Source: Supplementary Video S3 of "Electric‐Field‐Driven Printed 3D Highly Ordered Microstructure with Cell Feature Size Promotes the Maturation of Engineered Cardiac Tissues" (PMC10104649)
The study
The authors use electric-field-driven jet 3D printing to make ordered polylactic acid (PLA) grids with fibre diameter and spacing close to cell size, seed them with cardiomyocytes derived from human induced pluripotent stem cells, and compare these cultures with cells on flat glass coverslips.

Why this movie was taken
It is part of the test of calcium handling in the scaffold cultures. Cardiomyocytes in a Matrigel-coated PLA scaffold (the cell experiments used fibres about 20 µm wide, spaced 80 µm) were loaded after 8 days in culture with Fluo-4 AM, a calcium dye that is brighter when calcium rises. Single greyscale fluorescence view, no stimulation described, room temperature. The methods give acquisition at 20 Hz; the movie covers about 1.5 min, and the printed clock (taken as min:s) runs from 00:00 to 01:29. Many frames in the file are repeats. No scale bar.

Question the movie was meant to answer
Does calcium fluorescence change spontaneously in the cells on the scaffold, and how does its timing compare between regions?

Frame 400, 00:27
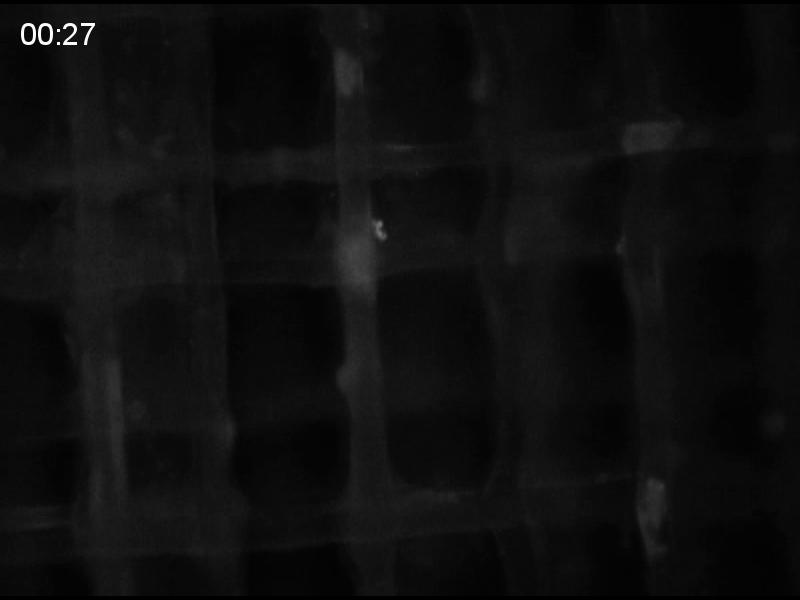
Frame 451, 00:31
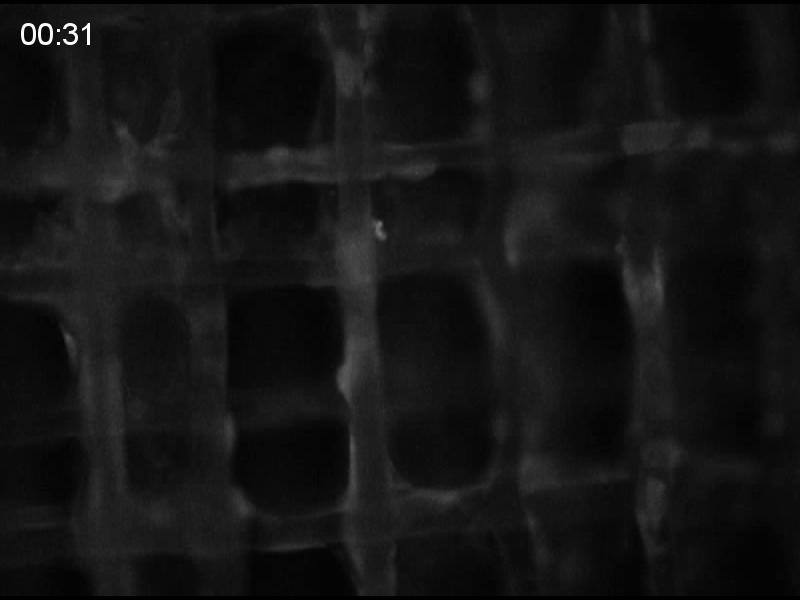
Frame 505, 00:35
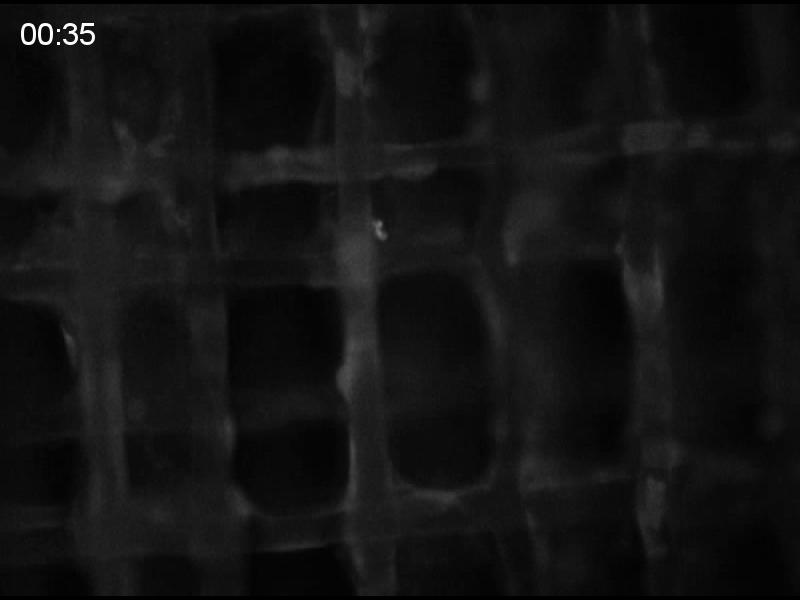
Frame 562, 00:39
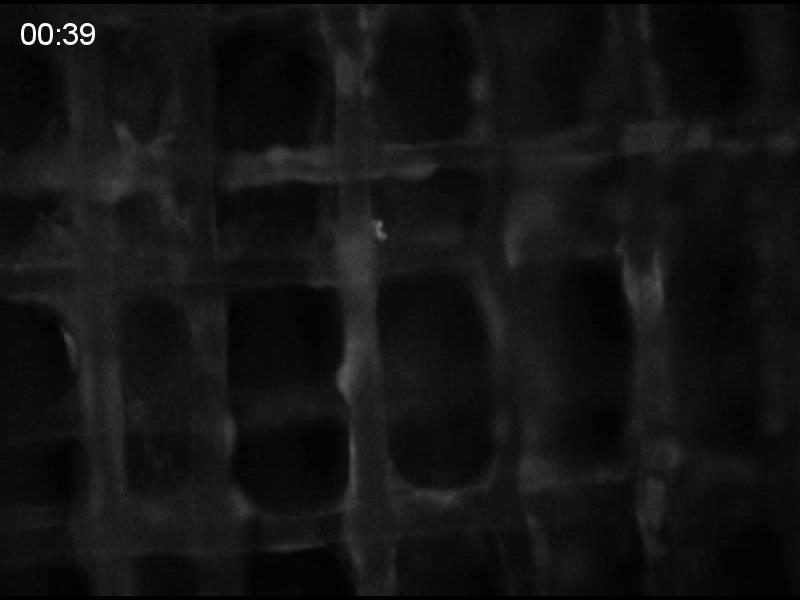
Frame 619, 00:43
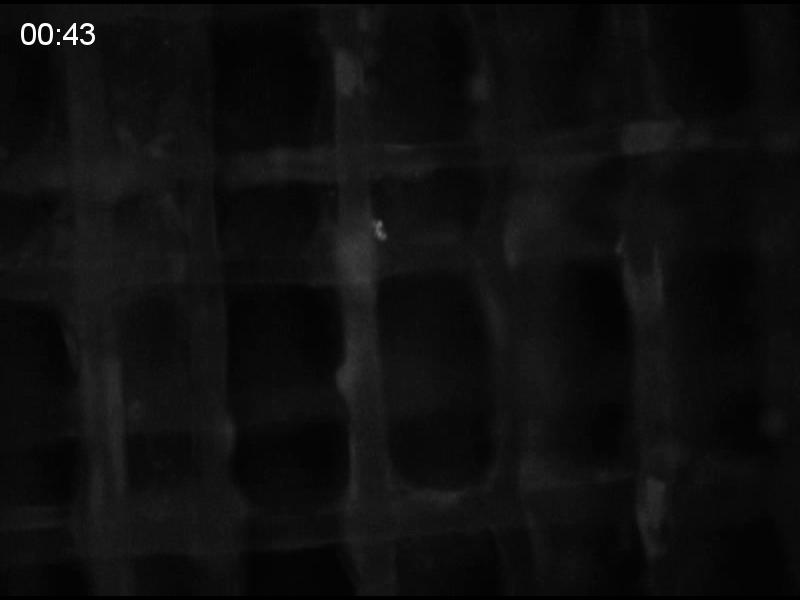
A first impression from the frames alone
The long pause may mark a handover between two pacemaker regions. Seen (from the notes' denser views): the right or lower right leads at 00:21, 00:24 and 00:43, before the 13.6 s silence. After it, the upper left leads at 01:07 and 01:24, and probably at 01:16. An earlier beat (00:07) also had an upper-left lead, and the leaders at 00:48 and 01:01 are hidden, so the match in time is suggestive only. Known: when a dominant pacemaker stops, an overdriven subsidiary one can take a long time to escape, then fires slowly and unsteadily. Inference: failure of a right-sided source followed by delayed escape of a left-sided one would link the silence, the reversed lead and the slow irregular beats after it. Each lead rests on differences of roughly 0.05 s, close to the sampling limit.

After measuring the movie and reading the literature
Beat's leading side changes, but not at pause
In a lab-grown lattice of human heart cells the side of the view that lights up first really does change during one recording, but the switch to the left comes one beat after the long pause and the left had also led at the start, so the movie does not show that the pause is one pacemaker handing over to another.

A sheet of heart cells is driven by whichever region fires first. The first reader saw the right lead before a 13.6 s silence and the left after it, and proposed that one pacemaker failed and another escaped slowly. The cause of the silence cannot be tested in this movie. What can be tested, the lead just before against just after it, came out against a handover.

The rhythm is as described. Beats slow from 2.3 to 4.6 s, then a 13.56 s gap and four slow beats. Measured regions are quiet in the gap to 2.6% of a beat, and a planted 15% local event was recovered.

The change of lead is real in this one recording. Frames are 0.2 s apart and leads are tens of milliseconds, so a lead can be read only when a frame falls on the upstroke: 16 of 19 beats. The colour version, S4, catches other instants of the same beats and agrees (rho 0.89). In the independent 14-day recording, S5, the lead scatters by 2.7 ms over 20 beats, against 24 ms here. Six of 16 beats are left-led: the first three and the last three. Between them the right leads, firmly at 24 s and less firmly at 15, 18 and 21 s. The reader's lead at 00:43 is not confirmed.

The timing fails. The last beat before the pause is already 32±4 ms to the left of the one at 24 s. The first beat after it is no further left (+21±8 ms, the wrong direction; zero in S4 alone). The step to the left comes one beat later (-41±9 ms), and resembles the fast early beats (map correlations 0.60-0.76). Against my own first reading, the fits disagree on whether the right still led at 28-39 s. A source outside the view or in the midline that stopped at 48 s is not excluded.

I favour several sources or routes trading the lead in a culture whose automaticity was falling, perhaps through room-temperature Ringer or light; this is inference, and slowing alone does not explain so long a gap.

The paper's Fig. 5c,d shows 15 synchronous beats with widening gaps and stops before the pause; Figs S9 and S11 add nothing on lead. In mouse cultures, wandering origins, pauses and larger origin changes after longer intervals are already published, with the takeover idea (PMC9541716). Only the setting is new.

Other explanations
A. Right source fails, left source escapes (reader's idea), about 10%. For: right leads at 15-24 s, left at 67-84 s, slow rhythm after; in the corrected fit the beats at 28-39 s are mixed, so a right lead may have lasted longer than I first thought. Against: the last beat before the pause is already 32±4 ms to the left of 24.4 s; the first beat after it is no further left (+21±8); the late left pattern also led the first, fast beats (map correlation of the 6.9 s beat with 67, 76, 84 s: 0.76, 0.60, 0.66), so it is not simply a slow site.
B. A midline or off-field source stops at 48 s and the left takes over one beat later, about 15%. Not excluded: near-neutral maps do not locate a source, and the first beat after the pause could be a one-off escape. Nothing shows it directly.
C. Exit block of a source that keeps firing, about 10%. For: 13.56/4.59 = 2.95. Against: later intervals are not simple multiples; no local activity above the limits in checks.
D. One off-field source with changing routes, about 25% for the lead changes. Cannot be separated here.
E. Sampling, codec or readout artefact, under 5% for the six left leads. Against: sign reverses, two encodings agree, S5 scatter is 2.7 ms. For: S3 and S4 share source data, so a shared acquisition fault would pass; beats at 0.8 of the upstroke are biased.
Lead and pause are separate questions, so these do not sum to 100.

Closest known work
NEAREST: PMC9541716 (opened, passages). Murine cardiomyocyte cultures on electrode arrays: origin switches often and abruptly; a 6.07 s pause occurs; longer intervals go with larger changes of origin (rho 0.169 in the example recording); and the authors explain that when the primary region slows another takes over. So the reader's general idea is already in print. Differs: mouse, electrical, wide field, no scaffold.
PMC4452796 (opened, passages): neonatal rat monolayers, fluo-4: several initiation sites and pauses over 3 s, dependent on substrate. Differs: rat, glass and PDMS.
PMC8178324 (search opening only): mouse and human ES clusters, intervals against simple overdrive suppression.
LEFT AS NEW: only the setting (hiPSC cells on a cell-scale PLA lattice presented as synchronous), in one recording. Eight searches in all, most on broad terms, so absence is weak evidence.

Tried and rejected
First mapping script crashed, replaced. Quadrant and plane fits alone were not trusted, because a slow upper strut and a fast mid-strut spot bias nearly every beat; residual maps and a rise-shape-corrected fit with an injected shift and S5 as control were added. My earlier statement that the right lead was gone by 28 s is withdrawn: the fits disagree there. My earlier wording that the beats beside the pause do not differ is also changed: the corrected fit has them differ by +21±8 ms, but in the wrong direction for a handover and not in S4 alone (0). Vertical lags late on the upstroke rejected as bias. Lead against preceding interval: rho -0.38, p 0.12, not significant. Searches on light and overdrive in hiPSC cells gave no direct match.

